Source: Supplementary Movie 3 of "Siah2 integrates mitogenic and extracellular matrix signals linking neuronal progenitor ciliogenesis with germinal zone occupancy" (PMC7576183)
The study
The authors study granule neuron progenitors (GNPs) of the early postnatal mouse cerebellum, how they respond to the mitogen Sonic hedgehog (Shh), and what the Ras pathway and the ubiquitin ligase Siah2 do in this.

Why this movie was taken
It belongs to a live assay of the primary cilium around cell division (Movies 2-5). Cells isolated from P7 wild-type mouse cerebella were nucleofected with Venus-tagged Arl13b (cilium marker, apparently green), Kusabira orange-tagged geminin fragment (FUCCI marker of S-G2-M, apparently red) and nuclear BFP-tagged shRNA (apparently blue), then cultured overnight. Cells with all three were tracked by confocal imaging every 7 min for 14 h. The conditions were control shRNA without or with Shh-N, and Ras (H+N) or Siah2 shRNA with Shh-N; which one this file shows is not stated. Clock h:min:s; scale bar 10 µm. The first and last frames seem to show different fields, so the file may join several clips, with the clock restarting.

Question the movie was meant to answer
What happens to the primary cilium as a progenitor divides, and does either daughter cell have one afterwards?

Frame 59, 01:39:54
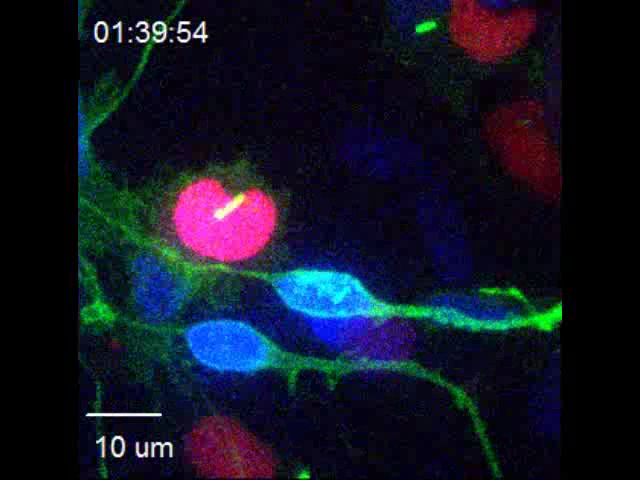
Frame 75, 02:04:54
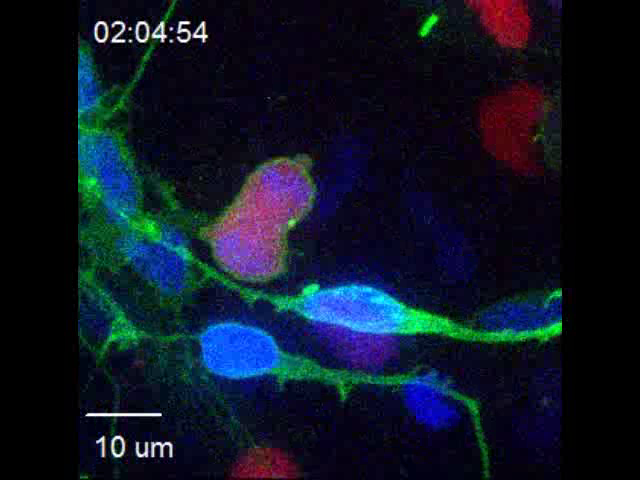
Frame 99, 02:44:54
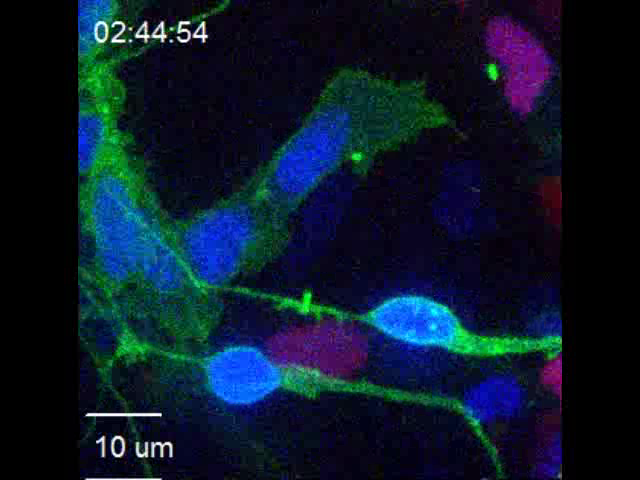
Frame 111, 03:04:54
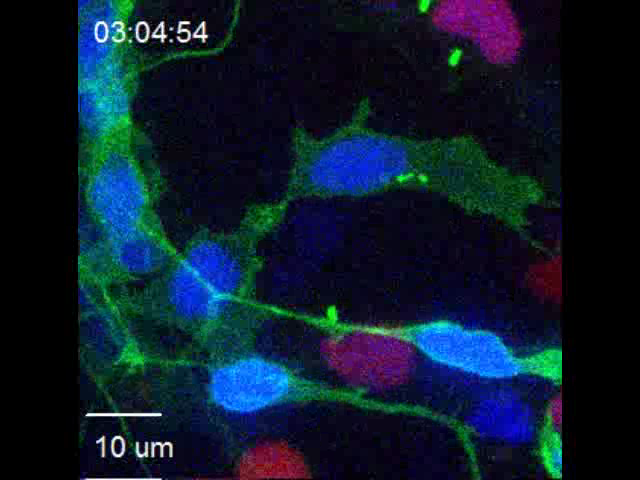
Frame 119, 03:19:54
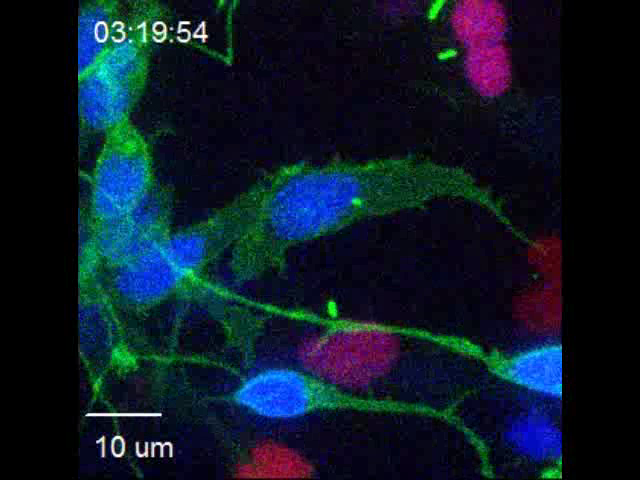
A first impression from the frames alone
Arl13b appears to redistribute from the cilium to the cell surface at mitosis. Frames: before division the tracked cell shows a bright rod and only a faint cytoplasmic halo. The rounded mitotic cell then has an Arl13b rim, and the daughters' whole outlines are visible for hours while rods regrow. The fourth progenitor also gains a rim just as its rod vanishes (frames 404-418). Late in S-G2 the sister's body is faint again beside a bright rod. Inference: ciliary Arl13b may be returned to the cell membrane at mitosis and recaptured as the cilium regrows, favouring internalisation or membrane fusion over shedding. Rounding, spreading, focus and new synthesis could also alter body signal, and a 3-5 µm cilium may hold too little protein to explain it.

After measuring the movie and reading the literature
Mitotic Arl13b rim probably reflects cell rounding
Cerebellar progenitors rounding up to divide look brighter at the edge for a fluorescent cilium protein, but in three of three cells checked in the other movies this happened while a bright cilium-like spot was still there, so the rim is not evidence that the protein moved out of the cilium; rounding of the cell is the likelier, untested, cause.

The decisive tests, converting ciliary Arl13b or summing linear 3D signal, cannot be run here; fate of the ciliary protein is untested.

The question is whether Arl13b passes from the cilium to the cell surface when a granule neuron progenitor divides. The first reader's pictures are real. In Movie 3 the tracked mother carries a long rod at 01:39:54 and a small dot inside a rimmed cell five minutes later, and a dimmer progenitor gains a faint rim as its rod disappears. That is two of two cells examined in this movie, but rounding happens at the same time.

The other movies partly separate the events. In three of three cells checked at low gain, one each from Movies 2, 4 and 5, the rounded cell has a rim while a bright Arl13b spot remains. Complete loss of the ciliary signal is therefore not needed for a rim. Two of those spots, in Movies 2 and 4, did shrink by tracker count, with a moving threshold, so partial release is possible.

In the mother, green over the nucleus rose from about 31 to 56 before the rod collapsed and reached 70 afterwards. Her integrated signal rose about 40% before loss, then changed by -2 to +10% while area fell by a third. The visible, clipped rod is about 6-10% of the body, so a transfer of that size would be hard to see. The early rise does not generalise: the fourth progenitor rises mostly at rod loss, and the Movie 4 cell and Movie 2 cell B are nearly flat until they round.

Recapture is unclear. In one daughter, body density rises from 41 to 56 while the rod first regrows. Later, the body dims more than the nuclear BFP (-38% against -24%, frames 210-303) as the rod brightens, a direction that recapture would predict; after that body ring and BFP fall together, though green over the nucleus does not. Dilution, bleaching or declining expression remain possible causes, untested.

The likeliest account, at about 75%, is that over-expressed Arl13b already covers the cell and rounding makes it visible edge-on. That cause is inferred. Neurons in the field are bright throughout, showing the reporter can fill the surface. Some red leaks into green, but green outlasts red.

The source paper scores ciliation only in what was read. The nearest paper opened describes pre-mitotic disassembly with internalised cilia in this tissue. What is left as new is a descriptive rim without an established mechanism.

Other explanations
A. Ciliary Arl13b returned to the plasma membrane and later recaptured. For: 2 of 2 Movie 3 cells show rim with rod loss; +10% wedge blip at frame 62, similar to visible rod content; daughter ring falls faster than BFP while its rod brightens. Against: 3 of 3 cells elsewhere have a rim with a bright spot remaining; mother shows no lasting gain after loss; daughter body brightens during first regrowth. As main cause of the rim about 8%; as an undetected minor contribution about 40%.

B. New synthesis or delivery in late G2. For: mother's pre-loss rise at steady area. Against: Movie 4 and Movie 2 B are nearly flat before rounding. About 25% as a contributor; untested.

C. Focus or display change. For: red and green both dip at frame 35; projection unknown. Against: rim in all four assay movies. About 20% as a contributor.

D. Red bleed-through. For: about 6 units in a red cell, mother saturated. Against: green survives the fall of red. Main cause under 5%; small contribution likely.

E. Shedding. Not excluded: fate of rod protein is untested. A dot stays in the mother at 62-65, against complete shedding in that cell only.

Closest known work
Nearest opened: PMC11320830 (passages), EM of P7 cerebellum: cilia kept in S/G2, disassembly with internalised cilia, no axoneme or vesicle on mitotic centrioles, contrasted there with this source paper's culture result. Same cell type and question; fixed, and does not follow Arl13b to the surface.
PMC6251972 (passages): ARL13B-Cerulean/Fucci2a; cilium lost shortly before mitosis; mentions mislocalisation on overexpression. Same reporter design; body signal at mitosis not in the passages read.
PMC6699714 (passages): IMCD3 cilia mostly shed whole, some resorbed; different cells and marker.
PMC7860134 (passages): ciliary gate loss delocalises ARL13B; background.
PMC4393111, PMC7252506, PMC3491994: search openings only.
Left as new: only a description of a reporter rim at mitosis, with no established mechanism.

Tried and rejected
Whole-body mask of the mother included a left neighbour, replaced by a wedge. An outer-edge/inside ratio fell from 0.49 to 0.40 after rounding because the mask edge lay outside the membrane; not used. Rod sums before frame 17 in a check were contaminated by neurites. Tracking of the red-only control cell, Movie 4's left cell and the fourth progenitor after frame 410 failed, so there is no full non-dividing control. Rod-pixel counts after rounding can be altered by rim spots and moving thresholds, so spot persistence rests on low-gain crops. The clipped-peak fit is only a lower bound.

